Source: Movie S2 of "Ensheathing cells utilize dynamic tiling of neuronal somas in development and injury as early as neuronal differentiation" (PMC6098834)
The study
The authors film living, anaesthetised zebrafish to study the cells that surround neuron cell bodies in the dorsal root ganglion (DRG), in early development and after laser injury.

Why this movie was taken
One ensheathing cell of a DRG was destroyed with a laser, exposing the neuron, and the ganglion was then filmed. Tg(sox10:eos) fish carry Eos, which changes from green to red under 405 nm light; the neuron was photoconverted. Left: unconverted Eos alone, in grey (ensheathing cells). Right: merge of unconverted (green) and converted (red, neuron) Eos. Other cells in the field are also labelled; the caption does not name them. Green arrowheads are the authors' marks. Spinning disk confocal z-projections from a 48 to 72 hpf time lapse, one frame per 5 min; printed clock 0 to 600 min. The delay between ablation and 0 min is not stated; no scale bar.

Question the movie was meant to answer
What, if anything, do the remaining ensheathing cells do around the neuron after one is ablated?

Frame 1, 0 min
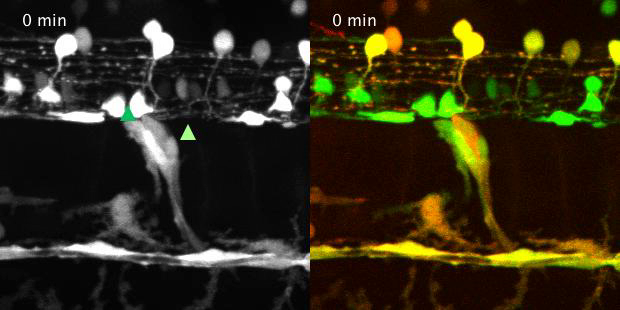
A dorsal root ganglion (DRG) at this age is a tiny sensory organ: one or a few neurons send one axon into the spinal cord and another to the periphery, while neural crest-derived glia wrap the cell bodies. In mature ganglia, such satellite glia isolate neurons from one another and buffer their surroundings. Here one ensheathing cell has been killed, testing whether the survivors leave the gap, extend over it or divide to fill it.

The ganglion sits just below the spinal cord, whose labelled cells and axon tracts run above it. Its neuron, marked by converted Eos, has an elongated cell body tapering ventrally toward a bright longitudinal strand, probably the lateral line nerve with its Schwann cells. Unconverted Eos lies mainly along one flank, as a patch at the cord edge and a bright band with a thin process trailing ventrally, and a small oval patch sits on the opposite flank, facing the lighter arrowhead. Both flanks therefore keep some glial cover, and the likeliest exposed face is the mainly converted upper soma between them.

The neuron also retains some unconverted Eos, so the grey signal over it is not proof of glial cover, and a projection cannot separate wrapping from overlap. The branched cell nearby, perhaps a pigment-lineage cell, also carries converted signal, so that colour alone does not identify a neuron.

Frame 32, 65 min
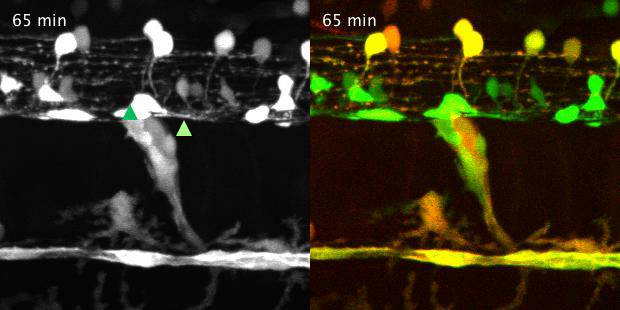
The ensheathing cells are reshaping around the neuron, not dividing. A thin ventral process shortens and is nearly gone by 65 min, while unconverted Eos, first concentrated in a band along one flank, spreads across the lower cell body. The oval patch on the opposite flank stays as it was. Probably the flank glia withdraw one process while actin-driven membrane spreads over the lower soma. The mainly converted face of the upper soma does not shrink, so the spread has not closed the exposed part; rearrangement in depth could also look like spreading in projection.

The two bright cells at the ventral cord edge, possibly oligodendrocyte-lineage cells, draw together and overlap from about 45 min, and one sends a process along the cord margin above the lighter arrowhead. In the study's companion movie of an unablated ganglion the same kind of marks denote ensheathing projections, so this cord process is probably not what the mark is for.

On the nerve strand, a cell rounds up by 35 min, splits into two round daughters at 45 min and flattens by 55 min. This is probably Schwann-lineage proliferation, common at this age, and is no evidence of ganglion repair.

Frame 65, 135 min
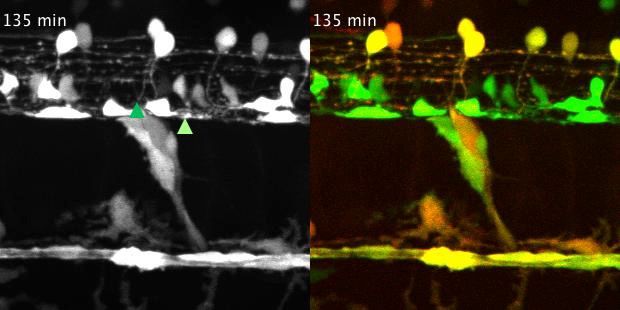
The surviving glia now hold their ground more than they advance. Unconverted Eos stays concentrated along one flank and the lower cell body, with a sharper border against the neuron, while the upper soma still shows mainly converted signal over an unchanged area. The small patch on the opposite flank persists; it could be the same cell wrapping behind the neuron or another ensheathing cell. The outer glial edge stays ragged with small protrusions. A fine process grows out beside the lower soma from about 110 min; it leaves the dim margin where the neuron lies rather than the bright glial sheet, so it is probably an exploratory neuronal protrusion, though its owner is not certain. Coverage looks incomplete, with no ensheathing cell division.

The overlapping cells at the cord edge separate by 85 min and end up on either side of the ganglion's dorsal tip, and the process along the cord margin fades at 85 to 100 min but is bright again by 120 to 135 min.

On the nerve, another cell rounds up by 100 min and cleaves into two round daughters at about 130 min, which are already joined into a lobed mass by 135 min. This is a second division in the probable Schwann lineage within 90 min, so the nerve glia are cycling at this age independently of the ganglion.

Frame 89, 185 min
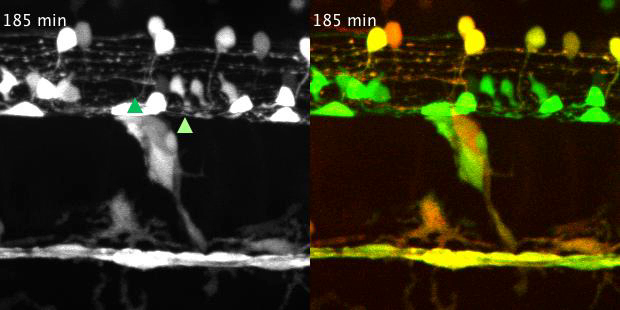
The glial cover is reorganising into two domains, suggesting that the flank band is made by two ensheathing cells pulling apart. Unconverted Eos is nearly continuous at 135 min, but a dim cleft opens from about 150 min between a dorsal patch at the cord edge and a broader patch over the lower soma. A thin strand still bridges them at 160 to 175 min. The two patches also differ in Eos content, with the unconverted form making up about three quarters of the signal in the dorsal patch and about two thirds in the lower one, as it already did at 0 min. That favours two cells with different exposure to the converting light, although neuron lying behind the lower patch would add converted signal too. No cell rounds up first. The lower patch becomes blunt and spans most of the soma's width, while the opposite-flank patch keeps its size. Glial membrane is probably being redistributed, with no clear net gain in cover, since the mainly converted face of the soma is as large as at the start.

The fine process beside the lower soma lengthens by 150 min, then retracts and branches at its tip, as an exploratory protrusion would.

On the nerve, the daughters of the second division flatten together onto the strand.

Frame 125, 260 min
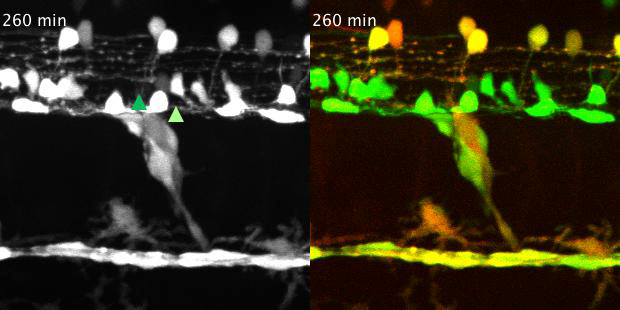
The surviving glia shift around the lower soma without covering more of the neuron overall. The opposite-flank patch lengthens along the margin from about 205 min, sending a thin rim up toward the cord, but it gets narrower as it gets longer, so its area hardly changes. The lower patch spans most of the soma's width, and with that rim it frames the lower soma as a loose cup, although a dim line still separates the two and the patch at the cord edge stays apart across its cleft. The mainly converted upper soma, sitting in the mouth of the cup, keeps nearly its whole starting area, so this is redistribution of existing membrane rather than closure. No cell rounds up. The neuron shifting within its cover could look similar.

The authors' arrowheads move closer to each other over the ganglion's dorsal tip. If they follow ensheathing projections from the two flanks, as in the companion movie, they are still well apart here.

The fine process beside the lower soma lengthens and bends by 220 min, then shortens again, still exploratory. On the nerve, the flattened daughters of the second division show no further division.

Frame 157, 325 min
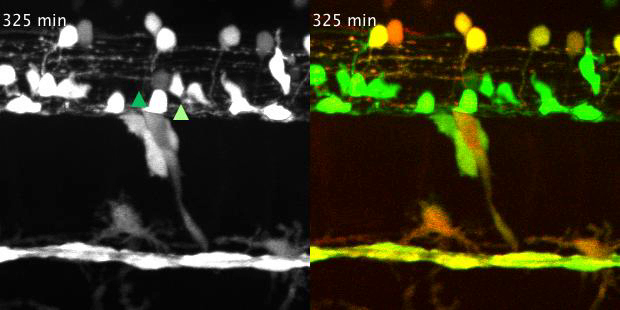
The surviving glia regather along one flank, and the exposed face of the neuron begins to narrow. The patch at the cord edge and the lower patch fill the cleft between them from about 280 min and form a nearly continuous band by 325 min, though they may still be two cells in contact. From about 300 min the mainly converted face of the upper soma starts to shrink, by roughly 15%, as signal rich in unconverted Eos encroaches on its margin. This is the first net gain in apparent cover, though a slimmer soma or overlap in depth would give the same picture. The lower patch shifts off the soma's tapering base and ends bluntly beside the neuron's ventral process, which now looks bare of bright glial membrane, so cover is moving toward the cell body and away from the axon. The opposite-flank patch remains beside the upper soma. No glial cell rounds up, so membrane is probably being redistributed. The fine process beside the lower soma withdraws by about 315 min.

In the cord, a probable oligodendrocyte precursor sends a process dorsally, rounds up by 315 min, and its body has moved up along that path by 325 min. Such precursors arise ventrally and spread through the cord during normal development (PMC8473979), so this is no evidence of ganglion repair.

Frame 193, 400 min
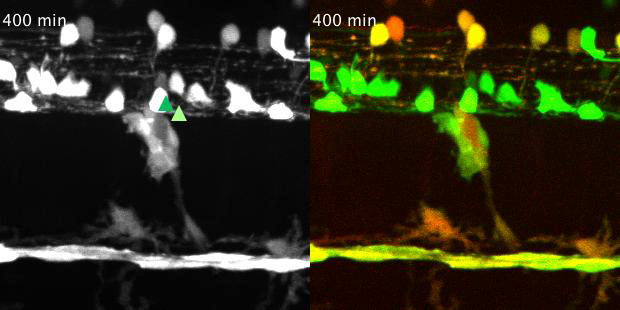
A surviving ensheathing cell divides, so the glia replace cells as well as move membrane. The lower glial cell smooths its edge by 335 min, then rounds up and brightens by 350 min as its cytoplasm gathers into a smaller footprint. A dark bar crosses it at 350 to 360 min, the condensed chromosomes excluding Eos at a metaphase plate; two bars have moved apart at 365 min, and by 370 to 375 min a cleft separates a round lower daughter from an elongated upper one, so mitosis from plate to cleavage takes about 20 min. By 400 min the lower daughter has flattened into a ragged sheet across the soma's lower end, while the upper one lies along the flank below a bright streak that reaches the cell at the cord edge. The dividing cell also carries converted Eos, so it was probably caught in the light aimed at the neuron.

The mainly converted face of the soma meanwhile narrows quickly, to a little over half its starting area by 400 min, mostly from the flank where the division occurs. The converted core keeps its Eos mix, so new unconverted Eos made by the neuron does not explain this; glial membrane sliding over the soma probably does, perhaps with a slimmer soma. The darker arrowhead crosses the dorsal tip toward the lighter one at about 350 min, as an advancing projection would.

Non-neuronal DRG cells also proliferate in uninjured fish at 2 days (PMC3438120), so ablation need not have triggered this division.

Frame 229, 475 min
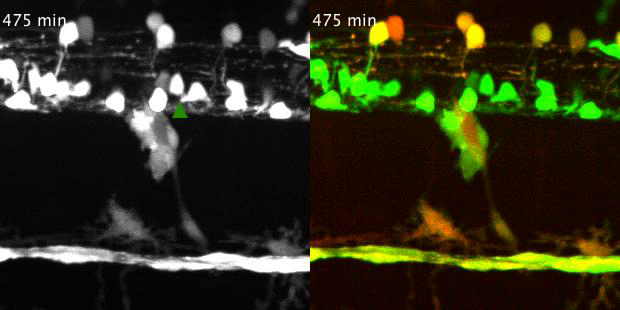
The daughters of the division settle beside the neuron, and glial cover now stabilises more than it advances. By 475 min unconverted Eos remains in a bright patch at the cord edge and a separate sheet over the lower soma, meeting at a narrow seam, while the opposite-flank cover persists beside the converted soma. The mainly converted face holds steady at a little over half its starting area. The glial cell at the cord edge gathers into a compact, bright, lobed body by 440 to 475 min, but no chromosome plate or cleavage follows in this interval, so this is contraction rather than a second division. The neuron is thus flanked on both sides and below, though projection cannot show whether the sheath is closed.

The authors' two marks converge and become one at 445 min. If they denote ensheathing projections, as in the companion movie, the single mark probably records the projections from the two flanks meeting, which fits the exposed face having stopped shrinking; the contact itself cannot be resolved here.

A fine process emerges near the soma's ventral exit by 410 to 425 min, shrinks and is again long by 475 min, still exploratory and of uncertain owner.

In the cord, a probable oligodendrocyte-lineage cell separates from a wedge-shaped neighbour by 425 min, then dims to a faint fan, probably moving out of the imaged depth. The dorsally migrated cell travels along the cord.

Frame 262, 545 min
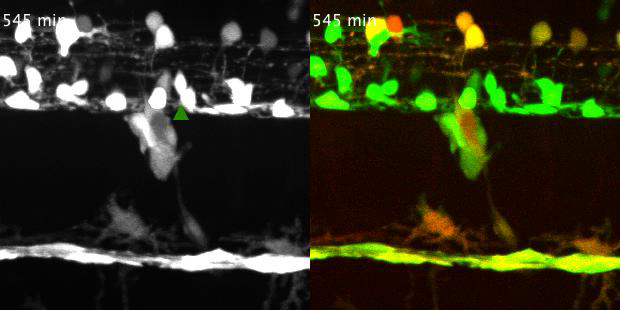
The surviving glia now remodel without dividing, drawing membrane along the neuron rather than enclosing more of it. The compact patch at the cord edge fades and elongates from about 510 min, and by 545 min a bright streak runs down the border with the converted soma. The seam I saw at 475 min is no longer distinct. This is probably one cell stretching along the soma, or two overlapping in depth; projection cannot separate these or show fusion. A short process points ventrally from the outer flank, while the opposite-flank and lower cover persist. The mainly converted face of the soma changes little, so the cover gained earlier is kept, with no clear further gain.

In the cord, another probable oligodendrocyte precursor leaves the ventral cluster by 495 min and reaches the dorsal neurons by 520 to 535 min, where it extends fine processes, consistent with normal dorsal migration.

Beside the arrowhead, a wedge-shaped cell meets its neighbour by 495 to 510 min; by 535 min it is gone and a flat cell, probably the same one, lies along the ventral cord margin. The authors' mark stays in place while these cord cells move, so it does not follow them.

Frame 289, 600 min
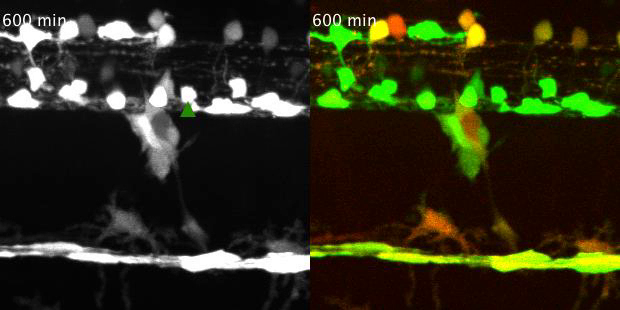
The surviving glia end the movie holding the cover they had, with only small adjustments at their margins. The bright streak of unconverted Eos along one flank, the opposite-flank patch and the lower sheet all persist, framing the mainly converted soma on both sides and below. The short ventral process on the outer flank shrinks into the margin by 600 min, while the fine process near the lower soma straightens and lengthens, still exploratory. No glial cell rounds up. Over the whole movie, the survivors stay, redistribute membrane and include one cell that divides, and the mainly converted face of the soma ends at about half its starting area. That is a lasting gain in apparent cover, made mostly between 300 and 400 min, but a sealed sheath cannot be confirmed from projections.

In the cord, the dorsally migrated precursor withdraws its ventral extension by 555 min, elongates and moves along the dorsal tract. A lobed cluster ventrally becomes ragged at 570 min and leaves a compact cell above flattened neighbours by 580 min, probably cells parting. The authors' single mark stays beside the ganglion's dorsal end through all of this, as expected if it records glial projections that have already met.

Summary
A zebrafish DRG at this age is a sensory neuron with few ensheathing glia, so losing one leaves the survivors to cover the soma. At 0 min unconverted Eos lies mainly along one flank of the neuron, with a small, lasting patch on the opposite flank. The glia withdraw a ventral process by 65 min and spread over the lower soma. From 150 to 185 min the flank cover separates into two patches, probably two cells, and by 260 min it forms a loose cup around the lower soma, all without reducing the exposed face. By 325 min the flank band has closed up again and the mainly converted face of the soma has begun to narrow. The lower glial cell then divides, with a chromosome plate at 350 to 360 min and cleavage by 370 to 375 min, and its daughters respread by 400 min. The converted face reaches a little over half its starting area by then and stays near that size to 600 min. Actin-driven membrane movement probably underlies these shifts. In the cord, probable oligodendrocyte precursors migrate dorsally, while on the nerve two Schwann-lineage cells divide, at about 45 and 130 min.

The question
The remaining ensheathing cells stay with the neuron, rearrange, and end up covering more of it. The frames to 260 min show only redistribution; those from 300 to 400 min show apparent cover advancing over the soma as one glial cell divides, and those at 475 and 600 min show the gain kept. The authors' two marks merge at 445 min. In their companion movie such marks denote ensheathing projections, so they probably record projections meeting, though I could not resolve the contact. Projection cannot prove a sealed sheath, and a slimmer soma could account for part of the narrowing. Cause is also open: in the companion movie of an unablated ganglion, glia climb around a young neuron over hours too, and non-neuronal DRG cells proliferate in uninjured fish at 2 days (PMC3438120). A companion movie without neuronal injury to the filmed ganglion, a day older, shows ensheathing cells nearly still. Age as well as injury may therefore set how mobile they are.

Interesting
1. The lower ensheathing cell divides while next to the neuron. The mitosis is clear, but not whether this is differentiated glia or a progenitor; in larval fish, dividing progenitors sit among the DRG's satellite glia and can produce neurons (PMC3438120). Following its daughters with a neuronal marker, in ablated and control ganglia, would tell.

2. The neuron's ventral process is broad at 0 and 135 min but thin by 325 min, and a spindle-shaped swelling remains where it meets the nerve. Glia may have withdrawn from the axon toward the soma, leaving a separate Schwann-lineage cell at the swelling, or the axon itself may have changed shape. The thinning is clear, its cause uncertain. Separate neuronal and glial membrane markers would distinguish these.

3. The exposed face narrows most while a glial cell rounds up, divides and respreads. The daughters' respreading could supply the new cover, or the neighbour at the cord edge could be advancing as its contact is released. The timing is clear, the link a guess. Labelling single glial cells, and blocking division after ablation, would test it.

